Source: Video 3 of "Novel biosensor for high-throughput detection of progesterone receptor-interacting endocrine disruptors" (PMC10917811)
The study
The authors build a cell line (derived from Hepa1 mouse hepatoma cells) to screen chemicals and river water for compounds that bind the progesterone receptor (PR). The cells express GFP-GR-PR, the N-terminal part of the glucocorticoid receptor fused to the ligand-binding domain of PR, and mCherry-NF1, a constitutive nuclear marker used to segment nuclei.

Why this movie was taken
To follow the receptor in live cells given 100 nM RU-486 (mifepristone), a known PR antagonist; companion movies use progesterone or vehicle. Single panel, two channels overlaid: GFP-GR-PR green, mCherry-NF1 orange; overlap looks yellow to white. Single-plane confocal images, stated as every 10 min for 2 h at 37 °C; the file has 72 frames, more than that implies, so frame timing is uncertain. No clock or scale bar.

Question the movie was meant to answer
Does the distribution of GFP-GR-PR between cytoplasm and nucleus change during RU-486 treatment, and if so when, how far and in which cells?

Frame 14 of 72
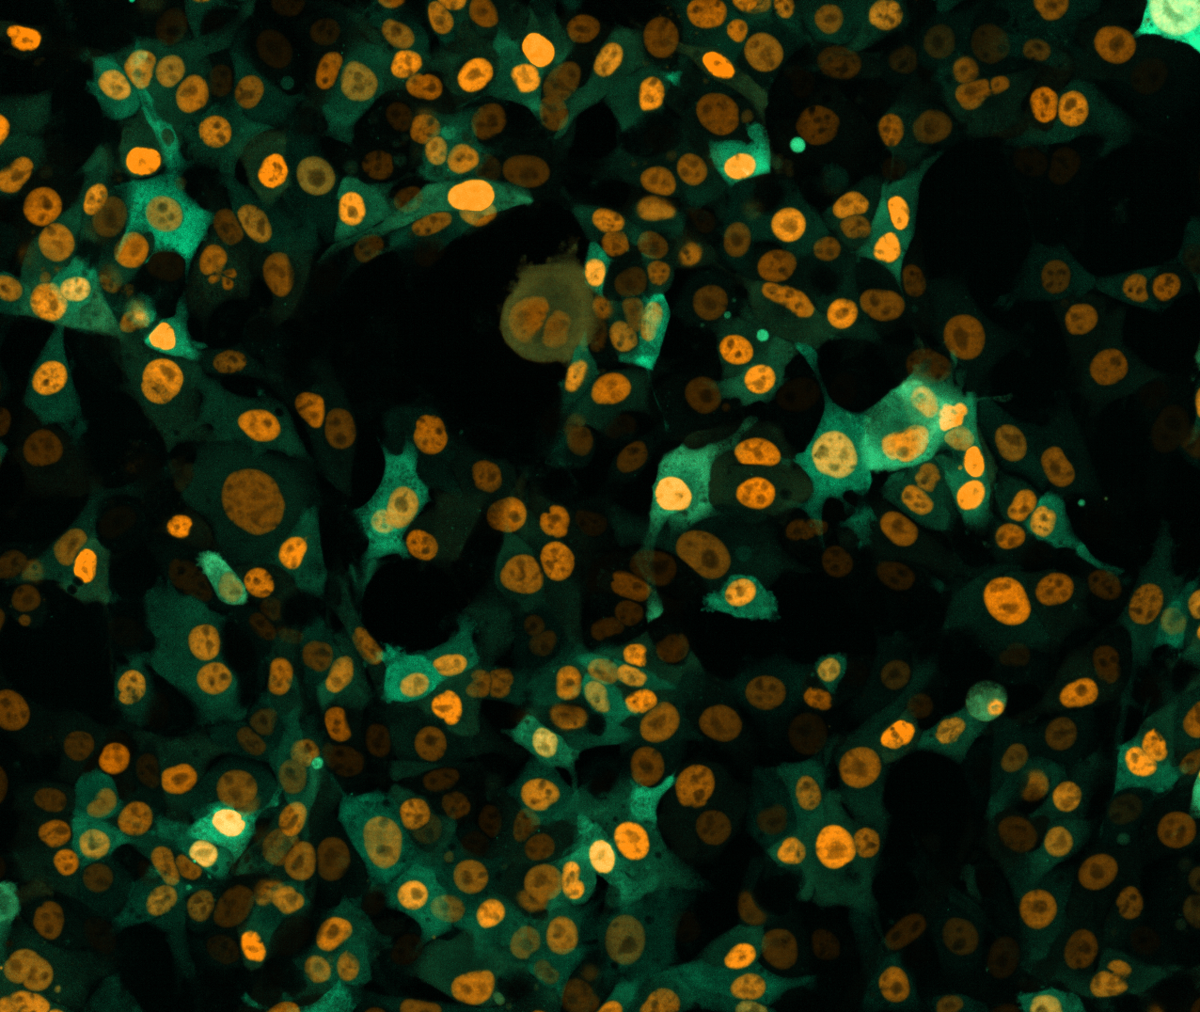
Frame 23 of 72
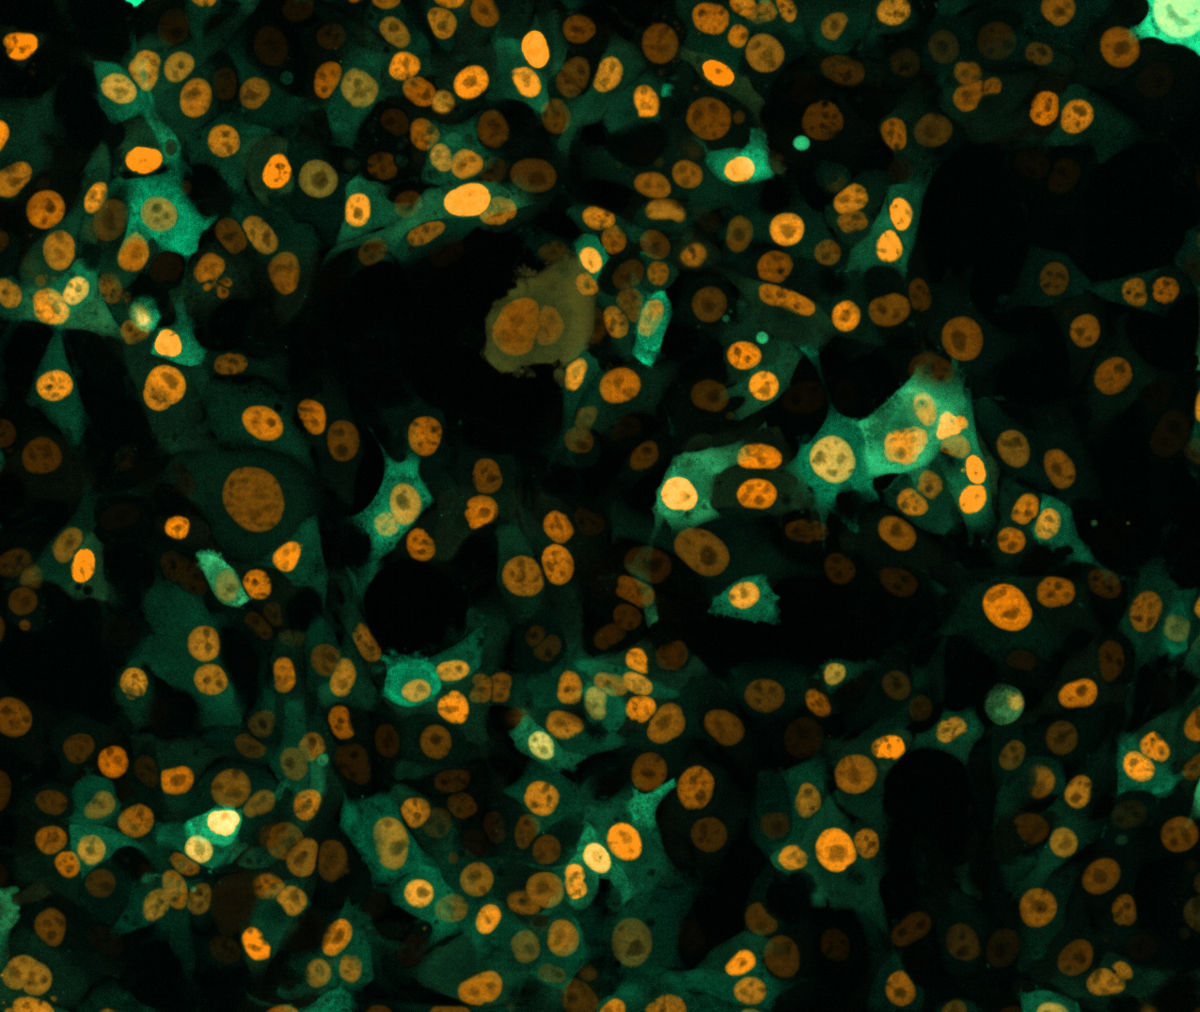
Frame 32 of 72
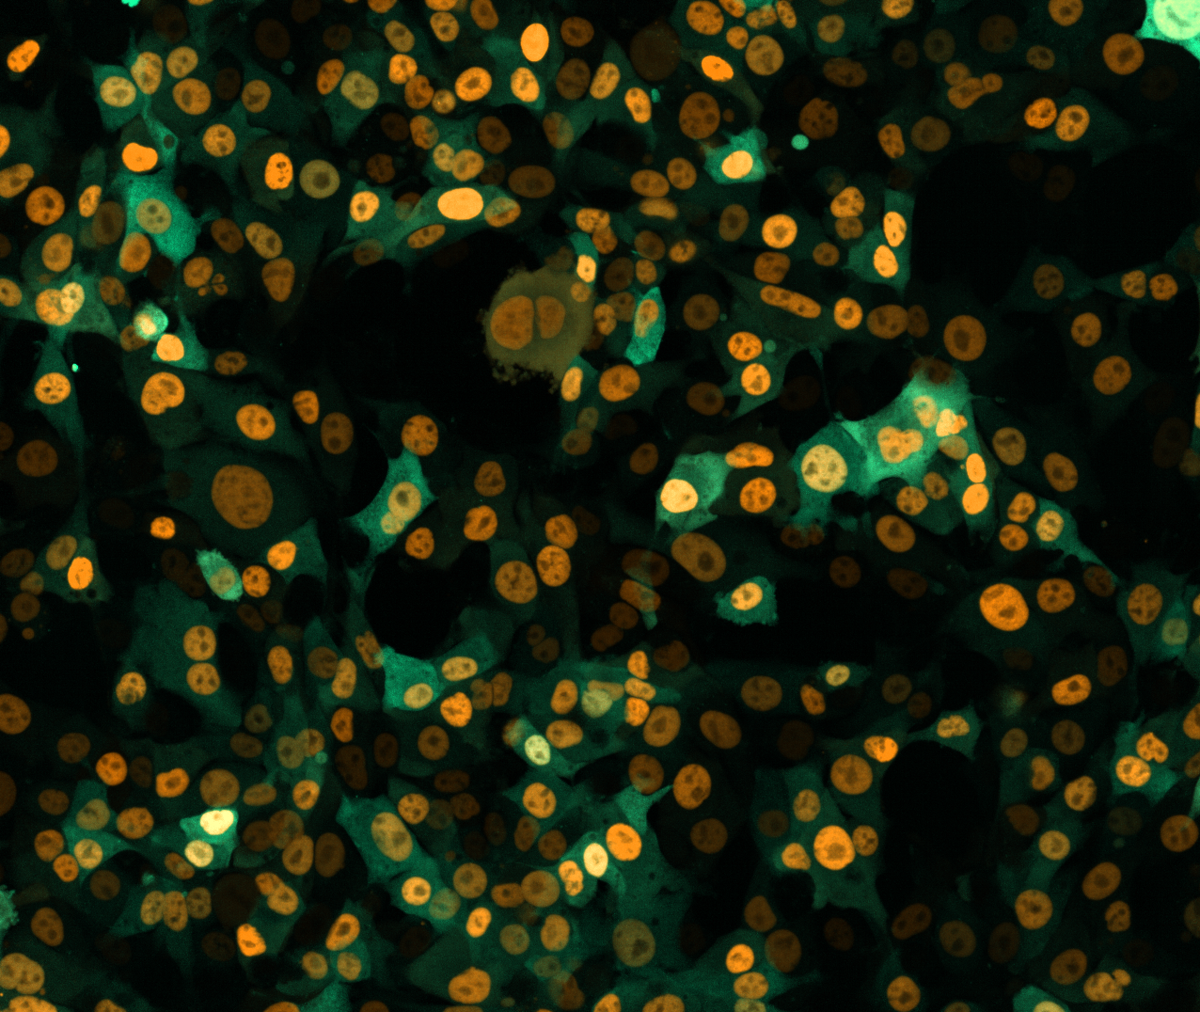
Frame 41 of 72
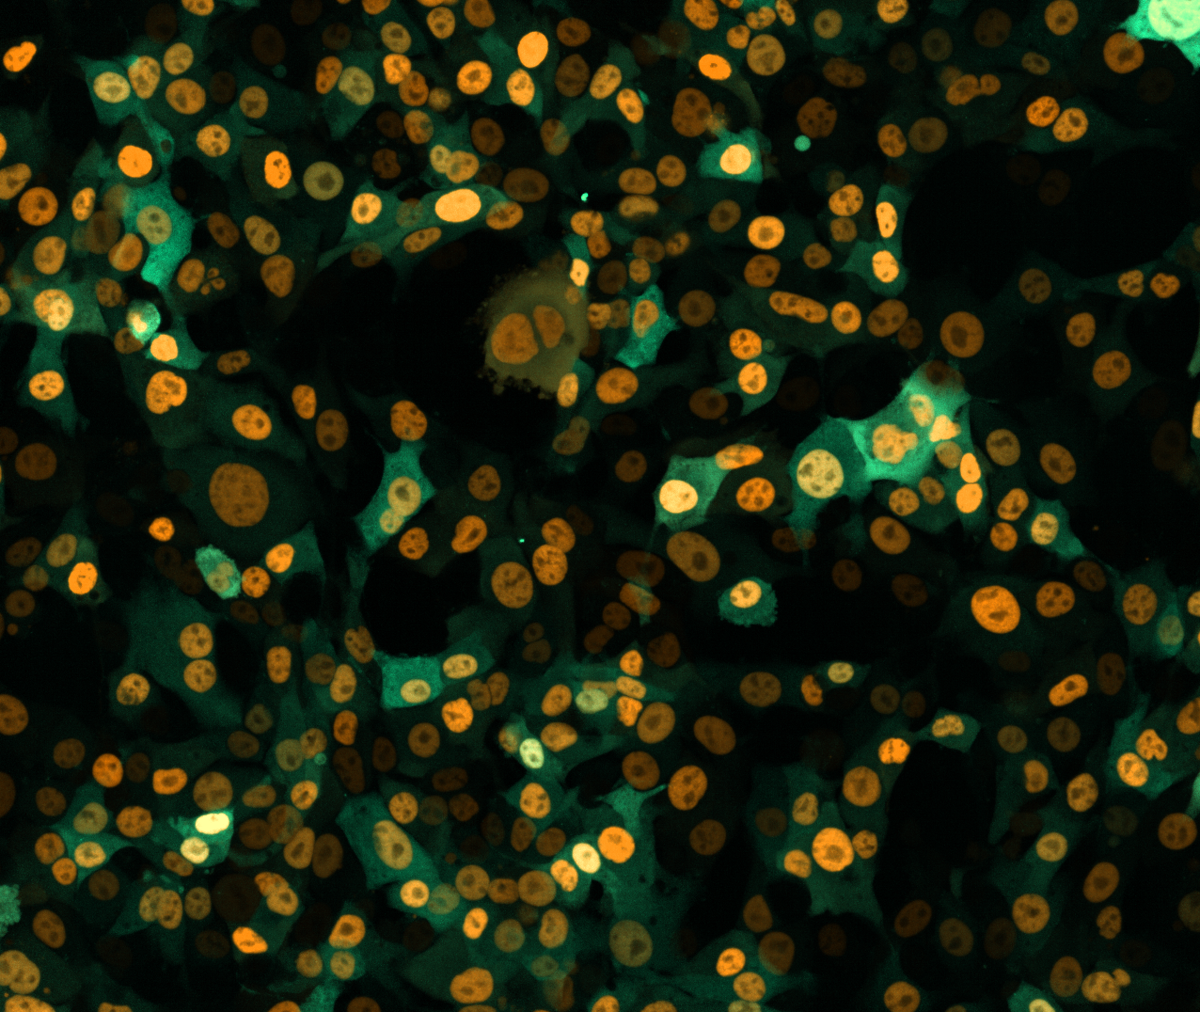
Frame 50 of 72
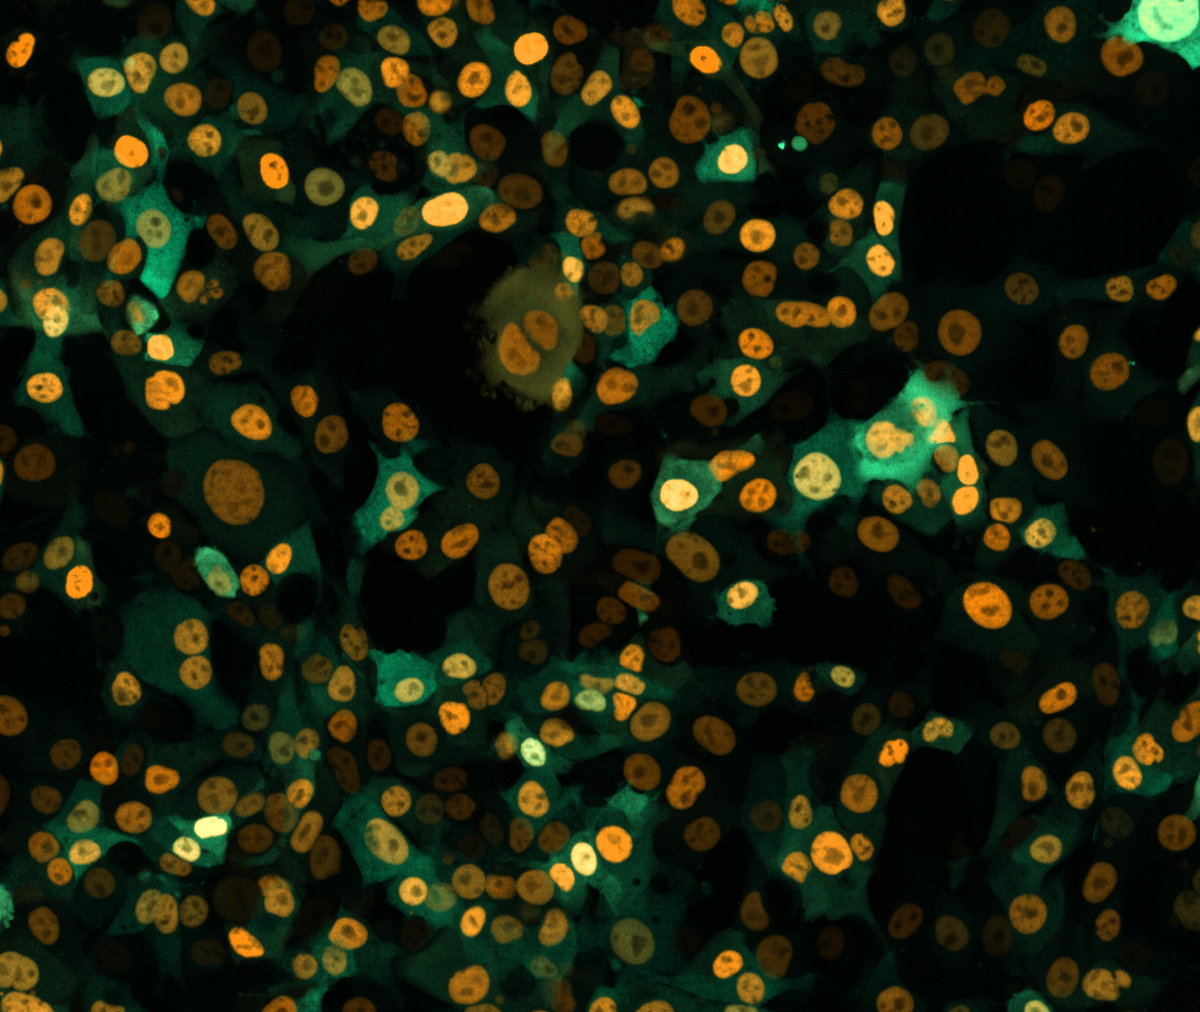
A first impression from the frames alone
Nearly steady population import may be a sum of cells that each start late and level off. The typical nuclear-to-cytoplasmic ratio climbs almost steadily (0.6, 0.7, 0.85, 1.0, 1.1, 1.2, 1.3, 1.5 in the notes) and is still rising at the end. The large-nucleus expresser instead rises to about 2 by frame 50 and then stays near 2 to 2.1, and the star-shaped cell reaches 1 only near frame 59. A slow average could therefore hide asynchronous cells with their own onset and ceiling, rather than one uniformly slow import rate. The two call for different mechanisms: variable release from chaperones or drug access per cell, versus weak import everywhere. For a biosensor, an endpoint average would mix delay with efficacy.

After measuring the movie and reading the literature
Single cells import slowly, not in staggered jumps
Tracked one by one, most cells take up the receptor as slowly as the population average does and begin early; a cell that looked late had simply started with an emptier nucleus.

The first reader suggested that the smooth rise of nuclear receptor under RU-486 hides cells that each wait, jump and stop. If so, an endpoint screen would mix delay with strength of response.

The raw description largely holds. Using the overlay's blue plane, which is GFP alone, the median nuclear-to-ring ratio climbs almost steadily from 0.57 to 1.55, while vehicle stays near 0.6 and progesterone reaches 7.5. The large-nucleus cell reaches 1.92 at frame 50 and slows, ending at 2.16; the star-shaped cell crosses 1 near frames 59-65.

The interpretation fails its most direct test. If the average were built from steep, staggered steps, single cells would rise much faster than the mean. They do not: the median cell takes 35 frames to go from 20% to 80% of its own rise, the same as the mean curve, and only 4 of 122 take less than half that. Artificial steep, staggered cells, with vehicle noise added, give about 10 frames. Nor do most start late: 126 of 135 had risen by frames 17-21, against 63 of 129 in vehicle, and 16 of 122 reach 20% after frame 20. The star-shaped cell starts at 0.36 and is already rising by frame 9, gaining 3.3-fold against 3.0-fold for the large-nucleus cell. Crossing a ratio of one mostly reports the starting ratio (Spearman -0.80).

Some measurements leave room for milder variety. Against quieter vehicle noise, the half-rise spread of 6.75 frames exceeds that expected from one shared curve, and onset shifts spread over up to about 20 frames cannot be excluded. Progesterone cells also exceed the null in timing and plateau. Yet half-times from nucleus and cytoplasm do not agree (rho -0.27, n=85), so this spread is not shown to be biological. Cells probably differ in extent, though crowded neighbours contaminate the ring. Thirteen of 135 cells fell below the response cut; one bright spindle cell kept a dark nucleus, which does not establish a subpopulation. The large-nucleus cell's slowing is real but uncommon: 6 of 122 flatten fully on the raw ratio.

So RU-486 import is slow within individual cells, at about a third of the early log slope under progesterone (0.019 versus 0.057 per frame). Why is untested. The paper already calls the response partial and plots its dose response, not its time course. Differing resting distributions are known for the glucocorticoid receptor. One field per condition and uncertain frame timing limit all of this.

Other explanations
A) Steady average made of late, steep, early-saturating cells (the reader's claim): about 4%. For: the large-nucleus cell slows after f50; 4/122 cells rise quickly; 6/122 flatten. Against: single-cell durations, early-rise counts and the injected control.

B) Slow import plus modest onset spread (up to about 20 frames) and differing extent: about 45% as an addition. For: quieter-noise null exceeded; ln-change robust sd 0.29 versus 0.18 in vehicle. In progesterone, half-rise IQR 4.75 exceeds the null limit of 4.0, and 31% of cells plateau against a limit of 25%. Against: no agreement between compartments; ring contamination by neighbours could create it.

C) Focus, drift or bleaching causes the rise: about 3%. For: early frames move and early GFP dims. Against: vehicle ratio stays flat; nuclear GFP rises ln 0.37 after f20 versus -0.04 in vehicle.

D) Rare non-responders: about 35% for at least one real cell. 13/135 cells fall below the response cut; several look overlapping, rounded or dim (inference). One bright spindle cell (x645,y316) keeps a dark nucleus, ratio 0.65 at f72.

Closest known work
PMC10917811 (source, opened): same movie, incomplete RU-486 translocation as averages; no single-cell timing seen.

PMC3146484 (nearest other paper, opened in passages): GR-EGFP in HeLa, starting nuclear/cytoplasmic distribution differs between cells and is tied to cell cycle; ligand-driven import is fast. Same: cells begin from different ratios. Differs: GR and dexamethasone, no antagonist.

PMC2572143 (opened in passages): single-cell AR high-throughput imaging; antagonists also induce translocation; expression and cell-cycle differences. Differs: AR, and the passages read are for fixed treatment times.

PMC3531459 (not opened; abstract seen): single-cell NF-kB translocation kinetics.

Left over as new: only a measured single-cell RU-486 time course for this sensor, a small descriptive addition. Searches in checks showed no direct match.

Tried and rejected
My first use of the spread test overstated its power: a 10-frame detection limit from delay injection became about 20 frames when the shared curve was shifted and noise was varied. I therefore rely on single-cell rise duration. 'Still rising late' was weakened because 64/129 vehicle cells pass the same slope cut. Delayed-exponential fits were dropped for onset because time constants hit their bound. Expression, nuclear area and mCherry did not predict RU-486 half-time. Script failures: checks (no output), 11, 20; rerun. Frames were not converted to minutes, since 72 frames do not fit 10 min x 2 h. One field per condition: well-to-well variation is untested.

